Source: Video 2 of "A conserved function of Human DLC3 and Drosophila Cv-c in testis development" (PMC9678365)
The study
The authors ask whether the RhoGAP protein Cv-c, which also carries a StART domain, has a role in forming the fly embryo's gonad, and test human DLC3 variants in the same setting.

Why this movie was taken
To follow a testis live in an embryo homozygous for cv-c C524, a nonsense allele giving a truncated protein without the GAP and StART domains. A separate movie shows a heterozygous control. Germ cells carry nos-nod::GFP (a microtubule-binding GFP fusion); male-specific somatic gonadal precursors carry six-moe::GFP (an actin-binding GFP fusion). Both are GFP, so both appear green and colour alone does not separate them. Single panel; confocal, x40 oil objective, 20-40 Z sections per time point, 0.5-1 µm apart, with 26-30 time points per movie. It covers embryonic stages 14 to 16. The time interval and scale are not given; the file contains many repeated frames.

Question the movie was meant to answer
How do the germ cells and somatic gonadal cells move and arrange themselves over these stages when cv-c is mutant?

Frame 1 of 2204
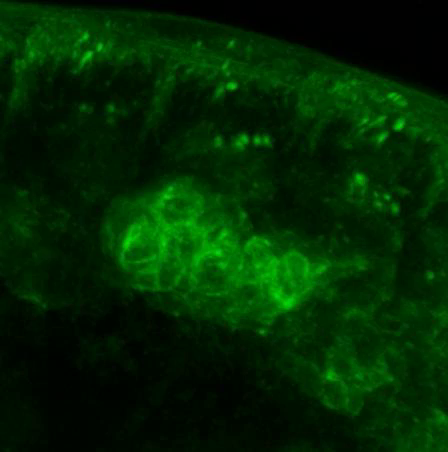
The embryonic testis is built from two cell types: germ cells, which migrate in from the posterior of the embryo, and mesodermal somatic gonadal precursors, which gather them up. In normal male embryos, male-specific precursors join the posterior end (PMC1885258), the cluster compacts into a rounded organ, and somatic cells send out protrusions that wrap the germ cells. Compaction and wrapping both need E-cadherin adhesion (PMC3530444). Cv-c is a RhoGAP that normally switches Rho1 off (PMC5854602), so the truncated protein, lacking the GAP and StART domains, tests whether this architecture also needs Rho activity to be limited.

At the start, the germ cells are already assembled into one elongated, lobed gonad. Several large, rounded cells sit in contact, their dark centres (probably nuclei) ringed by nos-nod::GFP on peripheral microtubules. At the narrower, probably posterior end, a brighter patch with a thin projection leading away may be male-specific precursors rich in six-moe::GFP, but the shared fluorophore leaves this uncertain. A smaller group of outlined cells lies apart from the gonad beyond that end; its identity is unclear, but similar tissue lies behind the heterozygous control's gonad, so its presence is not itself a defect. Coalescence has therefore largely occurred in this mutant, but the uneven outline alone cannot distinguish incomplete compaction from failing somatic enclosure.

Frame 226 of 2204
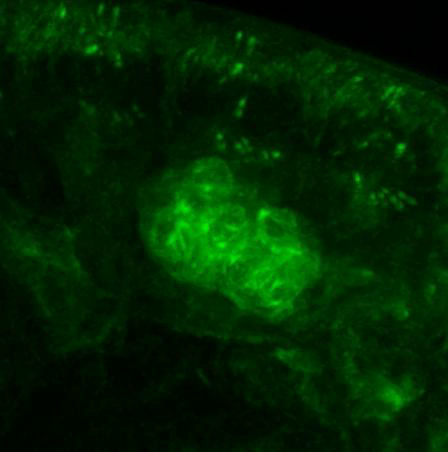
The mutant gonad is still compacting: over this interval its long axis shortens by roughly a fifth and the narrow end thickens into a second broad lobe. The two lobes first stand apart across a distinct cleft, which then partly fills as the cells pack closer together. So loss of the Cv-c GAP and StART domains has not abolished the forces that draw the cells together, probably adhesion between somatic and germ cells plus cortical contraction.

The resulting organ is not smooth, however. By the end, one rounded cell, probably a germ cell, bulges from the broad lobe and another sits at the surface beside the cleft. This could mean that the somatic cover is weak there, but a faint rim persists around much of the broad lobe, and no cell has left. The denser filaments and brighter signal fit tighter packing, though a shift in the imaged depth could contribute. The separate cell group stays outside the gonad.

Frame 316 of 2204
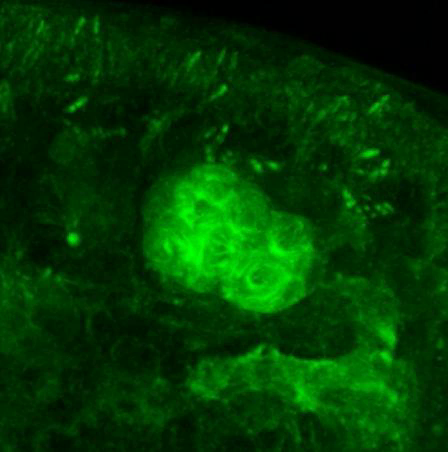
The mutant gonad keeps its cells together and rounds up further, but its two lobes do not merge into one smooth organ. The germ cell that bulged from the broad lobe now lies nearly flush with its neighbours, which weakens the earlier hint of a weak somatic cover there. A notch between the lobes remains.

The clearest change is in the smaller lobe, where tangled filaments give way to concentric rings around a dark centre, within a smooth, rounded edge. The inner ring is probably nos-nod::GFP on microtubules around a germ cell nucleus. The outer layers could be that cell's peripheral microtubules or six-moe::GFP in wrapping somatic cells, so they do not prove ensheathment. The cell beside the notch stays attached, with a persistent bright patch at its contact.

No germ cell visibly escapes. The band of tissue below the gonad appears abruptly along with other field-wide changes, so it probably reflects altered imaging depth or embryo movement rather than cell migration.

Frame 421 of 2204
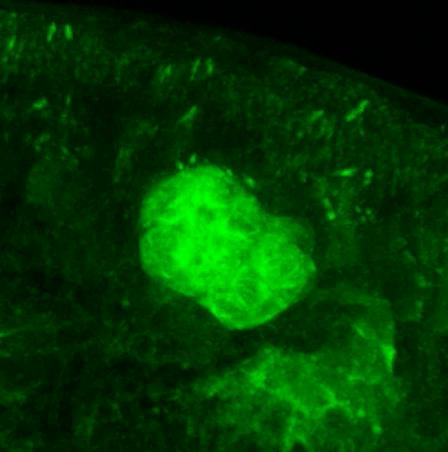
The mutant gonad keeps its germ cells packed together, and its two lobes join more broadly without the organ getting obviously shorter. The notch on its lower side opens into a shallow shoulder, while the upper side keeps a step. Adhesion and cortical tension probably still pull the cells together without the Cv-c GAP and StART domains.

The concentric rings in the smaller lobe last only briefly, giving way to several abutting outlines, so they probably showed one cell at a particular depth or orientation, not a lasting reorganisation as I implied earlier. A thin, bright, smooth rim now follows this lobe's outer edge. It could be six-moe::GFP in flattened somatic cells or cortical microtubules in the germ cells, so enclosure remains unproven.

Beside the upper step, a dimmer, rounded area now lies outside the brighter mass. It may be a poorly covered germ cell or simply one at another depth; no cell visibly detaches. The separate tissue below reshapes its edge without joining the gonad.

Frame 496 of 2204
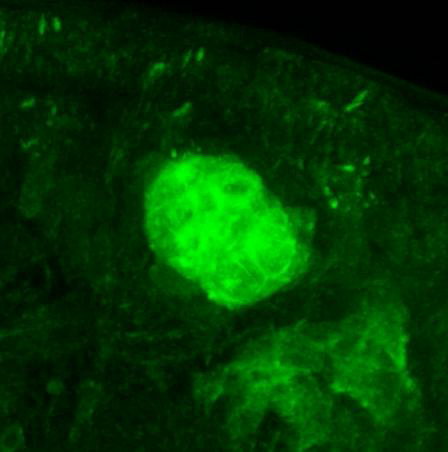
The mutant gonad keeps compacting: the step between its lobes shallows, and the bright mass draws into a slightly smaller, more continuous oval. Contractile and adhesive forces still seem to act on the cells without the Cv-c GAP and StART domains.

The dim material outside the smaller lobe changes differently. It goes from a rounded bulge to a thin, angular flap with a fainter fringe along the lobe's end. That shape fits a flattened somatic cell with weak six-moe::GFP better than the poorly covered germ cell I suggested earlier, although a neighbouring cell at another depth remains possible. If somatic, the flap could be covering the germ cells or lifting away from them; neither is shown.

Concentric filaments reappear in the smaller lobe and fade again, probably as one germ cell shifts or turns relative to the imaged depth. The lobe's smooth lower rim briefly draws into a sharp corner, then looks more ragged, but no germ cell emerges there.

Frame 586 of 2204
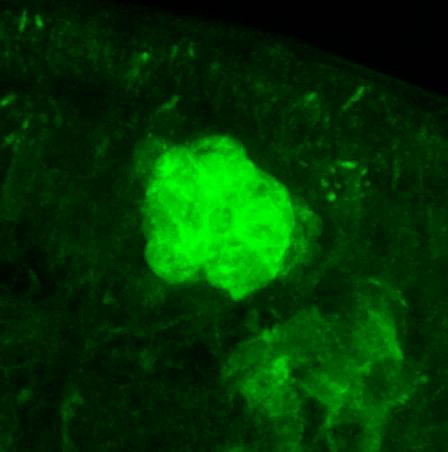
The mutant gonad stops smoothing and becomes knobbly: it stays compact, but individual cells at its surface round up and bulge. Separate knobs, probably germ cells, appear on the flank nearest the body wall and at the corner where the anterior end meets the inner flank (anterior here means opposite the end that male-specific precursors normally join). The inner edge draws into a persistent point. The corner knob beside a deep notch appears, flattens back into the mass, then stands out again. Because the view combines many optical planes, this is more likely a real change of shape or packing than a cell leaving focus: the cell bulges and is drawn back before bulging again. Every bulging cell remains attached. Cells are thus still held together, but the surface no longer confines them evenly, perhaps because the somatic cover is weak or mis-tensioned without Cv-c's RhoGAP activity; germ cells rearranging beneath an intact cover could look similar.

The dim flap at the posterior end broadens into a cap with several faint, rounded outlines, each well under half a germ cell's width. It is therefore more likely a group of small bodies than the single flattened cell I favoured earlier. They may be somatic precursors or blebs beside the germ cells, but their identity and any wrapping remain unproven.

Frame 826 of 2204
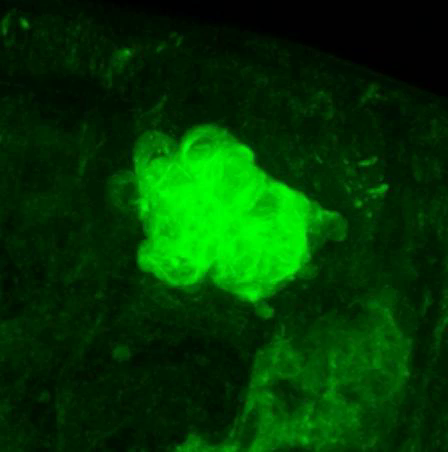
The mutant gonad now loosens at its edge: its outline grows by roughly a sixth, and rounded cells stand out around it instead of settling back. The cell on the flank nearest the body wall rounds up into a dome with a bright curved rim, probably a germ cell outlined by cortical microtubules. Two dimmer, rounded profiles appear early beside it and at the anterior end, and persist. The anterior one soon shows curved nos-nod::GFP filaments around a dark, probable nucleus, so it is more likely a germ cell bulging out than a rounded somatic cell, although it dims again later.

At the posterior end, the faint cap resolves into fewer rounded bodies, then a tapered projection with a blunt tip reaching outward. A small body appears below the inner point early on and stays nearby; it is much smaller than a germ cell, so it may be a fragment or bleb.

The core stays packed, so adhesion persists there, while containment at the surface seems to weaken. Mis-regulated Rho tension in the somatic cells could explain this, but no whole germ cell is clearly seen leaving.

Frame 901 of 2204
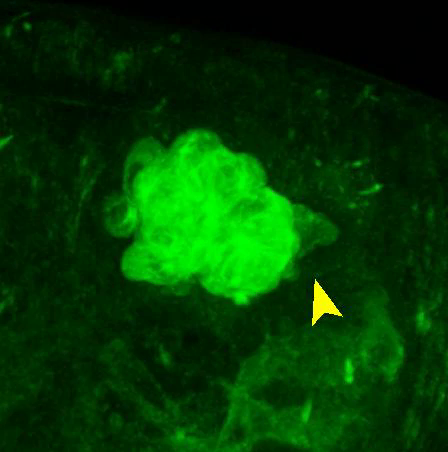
The mutant gonad keeps loosening at its surface, as more cells bulge from a core that stays packed. Along the flank nearest the body wall, a second cell rounds out beside the earlier dome and the notch below it deepens, while the cell at the anterior inner corner pushes further outward. The outermost profile at the anterior end brightens again into a ring of curved filaments, which strengthens its reading as a germ cell with cortical nos-nod::GFP. It still touches the gonad at a bright contact. This pattern fits germ cells adhering to the core while the surface layer restrains them poorly.

The posterior projection broadens into a dim, triangular flap, possibly spreading somatic cells. Beneath it the core still ends in a smooth, bright rim, and the authors' selected planes of this testis show a whole germ cell lying just inside that rim. The small body below the inner point draws close and disappears, so a retracting bleb is likelier than a lasting fragment. The authors' arrowhead now marks the edge near the flap, but no germ cell has visibly left there yet.

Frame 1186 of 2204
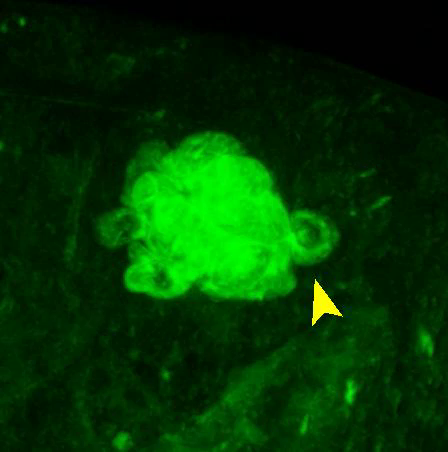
A germ cell squeezes out of the mutant testis at its posterior end, beside the authors' arrowhead. In their selected planes of the same testis it begins as an internal cell behind the rim. A rounded bleb first pushes through the rim, then the dark nucleus elongates into the opening and passes through. The exit takes about four recorded time points, while the dim flap shrinks and vanishes; the flap was therefore not this cell's edge, and may have been somatic cells or blebs. Bleb-first, nucleus-second passage suggests a narrow opening, with the cell pressed out by the packed core or pushing by its own contractility.

Outside, the cell holds its place, a nos-nod::GFP ring around its nucleus. It is not free: a bright, filament-like strand runs from its neck far into the core, either its own trailing process or a somatic one.

The germ cell at the anterior end also stays outside on a bright contact, and the inner corner cell rounds up around a clear dark centre. Bulges nearest the body wall, by contrast, partly flatten back. In the heterozygous control, no germ cell protrudes and the outline stays smooth, which fits local gaps in the mutant's somatic cover. None has fully detached.

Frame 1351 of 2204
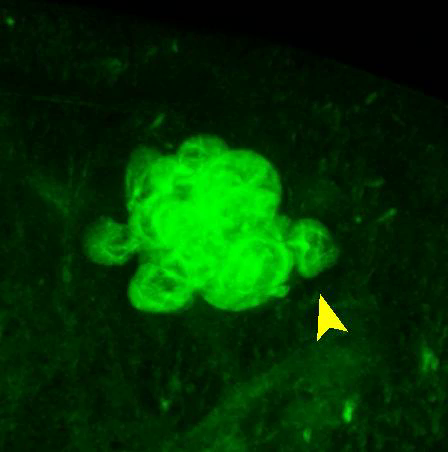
The mutant testis keeps unpacking into a cluster of rounded lobes, while its outermost germ cells stay tethered. The cell near the arrowhead stays beside the posterior end. The long strand that ran from its neck into the core thins, leaving a short contact on which its nos-nod::GFP filaments converge. Microtubules may be organised around that adhesion, or the cell may simply have turned. The anterior cell moves slightly further out on a thinner neck, and the inner corner cell swells with clearer gaps on either side.

A new structure emerges in the core: at the posterior inner corner, the squared edge becomes a large, smooth-walled dome. In single planes it holds a rounded body with no dark nucleus, unlike the germ cells, beside one germ cell that has a nucleus. It may be male-specific somatic precursors rounded into a ball. In the heterozygous control, the posterior end instead gains a bright, sharp-edged crescent, probably these cells spread over the germ cells. If so, the somatic cells survive here but do not spread as a cap; shared GFP leaves this unproven.

A small knob rounds up at the inner edge, then shrinks away, more like a bleb than an escaping germ cell. The bulges nearest the body wall stand out again. No cell detaches.

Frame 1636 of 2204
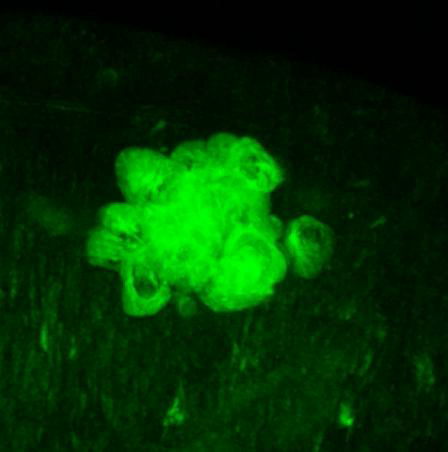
The mutant testis comes close to losing a germ cell: the one protruding at the posterior end goes from firmly tethered to barely joined. Its bright, filament-rich contact persists through much of the interval, then fades, leaving a rounded cell beside the core across a narrow, dim line. Its nos-nod::GFP filaments, which had converged on the contact, now curve around a dark, probable nucleus. This fits microtubules having been organised around that adhesion, though rotation could contribute. Separation is not proven: the line stays well above the surroundings in brightness, and a small, dim knob on the core sits in it, possibly a contact remnant or a somatic cell.

Escape is not uniform. The anterior cell is drawn into a cone on a thin neck, then ends pressed beside a newly bulging neighbour, so its adhesion holds. Two cells nearest the body wall round out progressively, and a small, dim sphere appears at the inner edge and persists, perhaps a fragment or somatic cell.

The smooth-walled dome at the posterior inner corner keeps its shape, with a bright arc over a brighter mass, and becomes as bright as the core. That fits compacted, six-moe::GFP-rich somatic cells, but is not proof. Somatic restraint probably fails at many sites, leaving local adhesion to decide which germ cells stay.

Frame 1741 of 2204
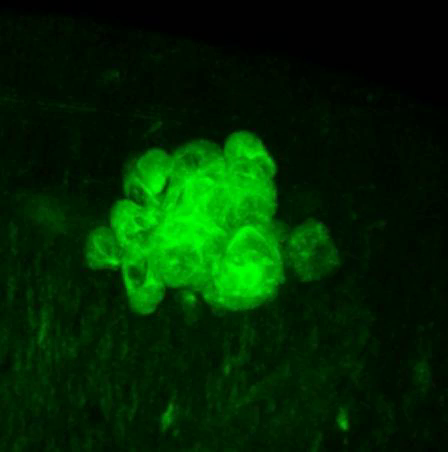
The mutant testis keeps coming apart into separately rounded germ cells, and the one that lost its bright contact neither regains it nor travels far. It stays beside the core, sometimes abutting it and sometimes across a narrow, dim line, so it probably lacks strong adhesion or active migration, though a faint tether could still hold it. Its nos-nod::GFP filaments re-form a clear ring around the nucleus and then shift again, and late on it becomes dim, speckled and angular. Because the filaments reorganise without a visible strong contact, I put too much weight on adhesion as their organiser; rotation or intrinsic microtubule dynamics could suffice. The rest of the field also loses signal, so the dimming does not show that the cell is dying.

At the anterior end, the outermost cell pulls clear of its bulging neighbour early and ends on a small bright contact. A cleft opens beneath the body-wall-side cell nearby and persists, while the inner corner cell lengthens. Local adhesions thus still hold these cells where somatic enclosure probably does not. The smooth posterior dome, the possible somatic mass, stays rounded and does not spread over them.

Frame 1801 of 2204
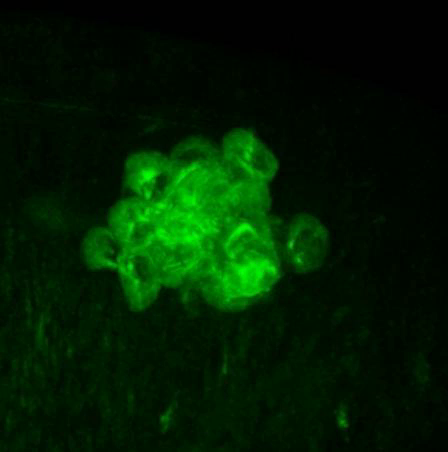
The mutant testis has neither recovered its enclosure nor lost another germ cell; its surface cells keep rounding up while they stay attached. The separated-looking cell regains a smooth outline and a nos-nod::GFP ring around a dark, probable nucleus, briefly turns dim and angular again, then rounds up once more. Such reversals argue against steady degeneration and fit a living cell that reshapes its cortex and microtubules, or turns, without migrating away. It still sits close beside the core.

Among the attached cells, the one nearest it on the body-wall flank resolves into an oval with a clear dark centre. Toward the anterior end, the cleft beneath the body-wall-side cell stays open, with bright filaments gathered beside it, and the outermost cell keeps its bright, narrow contact. Local adhesion probably still resists the cells' tendency to round up where somatic restraint is weak.

The gonad and the tissue around it dim together, so the fading of the small sphere at the inner edge need not be biological. Against this loss the posterior dome stands out as slightly brighter than the core, in keeping with a dense, six-moe::GFP-rich somatic mass.

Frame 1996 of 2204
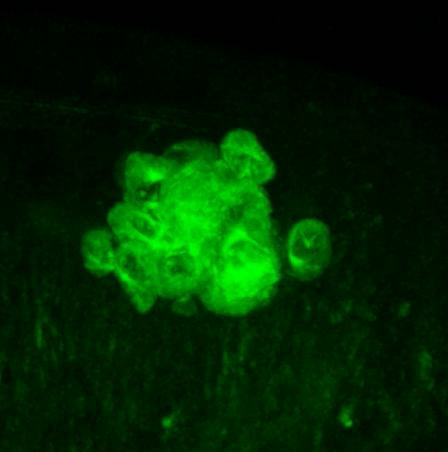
The mutant testis keeps its loosened arrangement: no further germ cell leaves, and the posterior one stays across the same narrow gap, at its clearest yet, without a lasting rejoining or migration. That cell dims, then recovers a smooth outline and a strong nos-nod::GFP ring, with a small forked filament across its dark centre, so it is probably alive.

The attached cells shift only locally. The outermost anterior cell shortens its thin neck and ends pressed against its neighbour, while the inner corner cell tapers to a point. Beside it, another cell resolves around a dark, probable nucleus. Local adhesion thus still pulls on cells that somatic enclosure probably no longer holds.

The posterior dome becomes the brightest part of the gonad, about a fifth brighter than the core at most, with a bright arc capping a bright mass. A rounded, six-moe::GFP-rich somatic cluster would look like this. In the heterozygous control the brightest late structure is instead a thin crescent over the posterior end.

Filaments across the core break into bright spots, then become continuous again late, when the whole field brightens. Microtubules may have remodelled, but changed imaging sensitivity could contribute. This recovery weakens bleaching as the explanation for the earlier dimming; the small sphere also reappears, so it had not been lost.

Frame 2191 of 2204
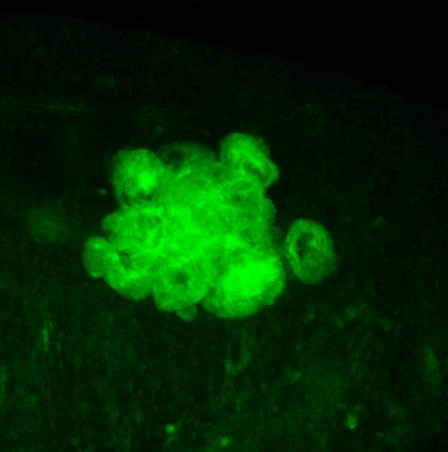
The mutant testis ends the movie still uncontained: more of its attached germ cells round up at the surface, while the core stays packed and no further cell leaves. The inner corner cell loses its pointed tip and becomes a blunt lobe. Its neighbour bulges steadily from the inner edge around a dark, probable nucleus, and the body-wall-side cell near the anterior end swells into a near-sphere. Cortical tension in the germ cells is probably shaping them where somatic cover no longer does. Fine filaments cross the cleft beneath that swelling cell before it partly closes, perhaps microtubules or somatic processes.

The separated-looking germ cell keeps its nos-nod::GFP ring but broadens; it repeatedly touches the core and parts from it again. A small knob in the gap comes and goes, which keeps a thin tether or somatic remnant possible.

The bright posterior dome, probably somatic, stays a ball at one corner. In the heterozygous control, a thin, bright crescent caps the posterior end and no germ cells protrude. Overall, this mutant could gather its germ cells but not keep them enclosed. That fits a requirement for Cv-c in maintaining somatic containment, although shared GFP leaves the somatic defect inferred rather than seen.

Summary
Somatic gonadal precursors gather the germ cells, wrap them and hold them as one organ. In other work this needs E-cadherin adhesion (PMC3530444), and Cv-c normally switches Rho1 off (PMC5854602). Here, the cv-c mutant testis starts as an elongated, lobed cluster (frame 1) and compacts into an oval as smooth as the control's by frame 496, so cells can still be drawn together. The organ then loosens: its surface becomes knobbly by frame 586, germ cells bulge on several sides by frame 901, and its outline grows by about half by the end. Between frames 961 and 1021 one internal germ cell squeezes out at the posterior end, a bleb first and then the nucleus, trailing a strand into the core. The strand thins, and its bright contact fades by frame 1636, but the cell stays beside the core, now touching, now just apart (frames 1636-2191). Meanwhile a smooth body without a dark nucleus rounds up at the posterior inner corner (frame 1351) and becomes the brightest part (frame 1996); it may be male-specific somatic cells. Probably the somatic cover fails to contain the germ cells, while local adhesions keep most in place.

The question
The movie answers partly. For germ cells the sequence is clear: they compact (frames 1-496), bulge (586-901), one leaves the interior (961-1021), and the rest remain a loose cluster of rounded cells (1741-2191). For somatic cells the answer is indirect, because both markers are GFP. The best clue is the comparison with the heterozygous control, whose gonad stays smooth, with no protruding germ cell, while a bright crescent, probably male-specific precursors, spreads over its posterior end. The mutant never shows that crescent, only the rounded body. Failed ensheathment therefore remains inferred, and one embryo of each genotype cannot show how often cells escape.

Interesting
1. The gonad compacts before it loosens (frames 496 to 901). Cv-c may be needed to maintain containment more than to gather cells, or force may build until a weak cover gives way. I am fairly sure of the order, unsure of the cause. Restoring Cv-c in somatic cells at different stages, or imaging myosin and using laser cuts, could separate these.

2. The extruded germ cell sends out a bleb before its nucleus follows (frames 961-1021), then stays nearby. It may be squeezed through a small gap by the packed core, or push itself out and lack strong motility afterwards. I am confident of the exit, but not that the cell is ever fully free. A membrane marker in a distinct colour, with E-cadherin imaging and cutting of the trailing strand, would test this.

3. The posterior body rounds up (frames 1351-2191) where the control forms a crescent. Excess Rho activity could stop somatic cells spreading over germ cells, or they could have lost adhesion to them. I am unsure that the body is somatic. A male-specific precursor marker in another colour, and lowering Rho activity in those cells, would test it.

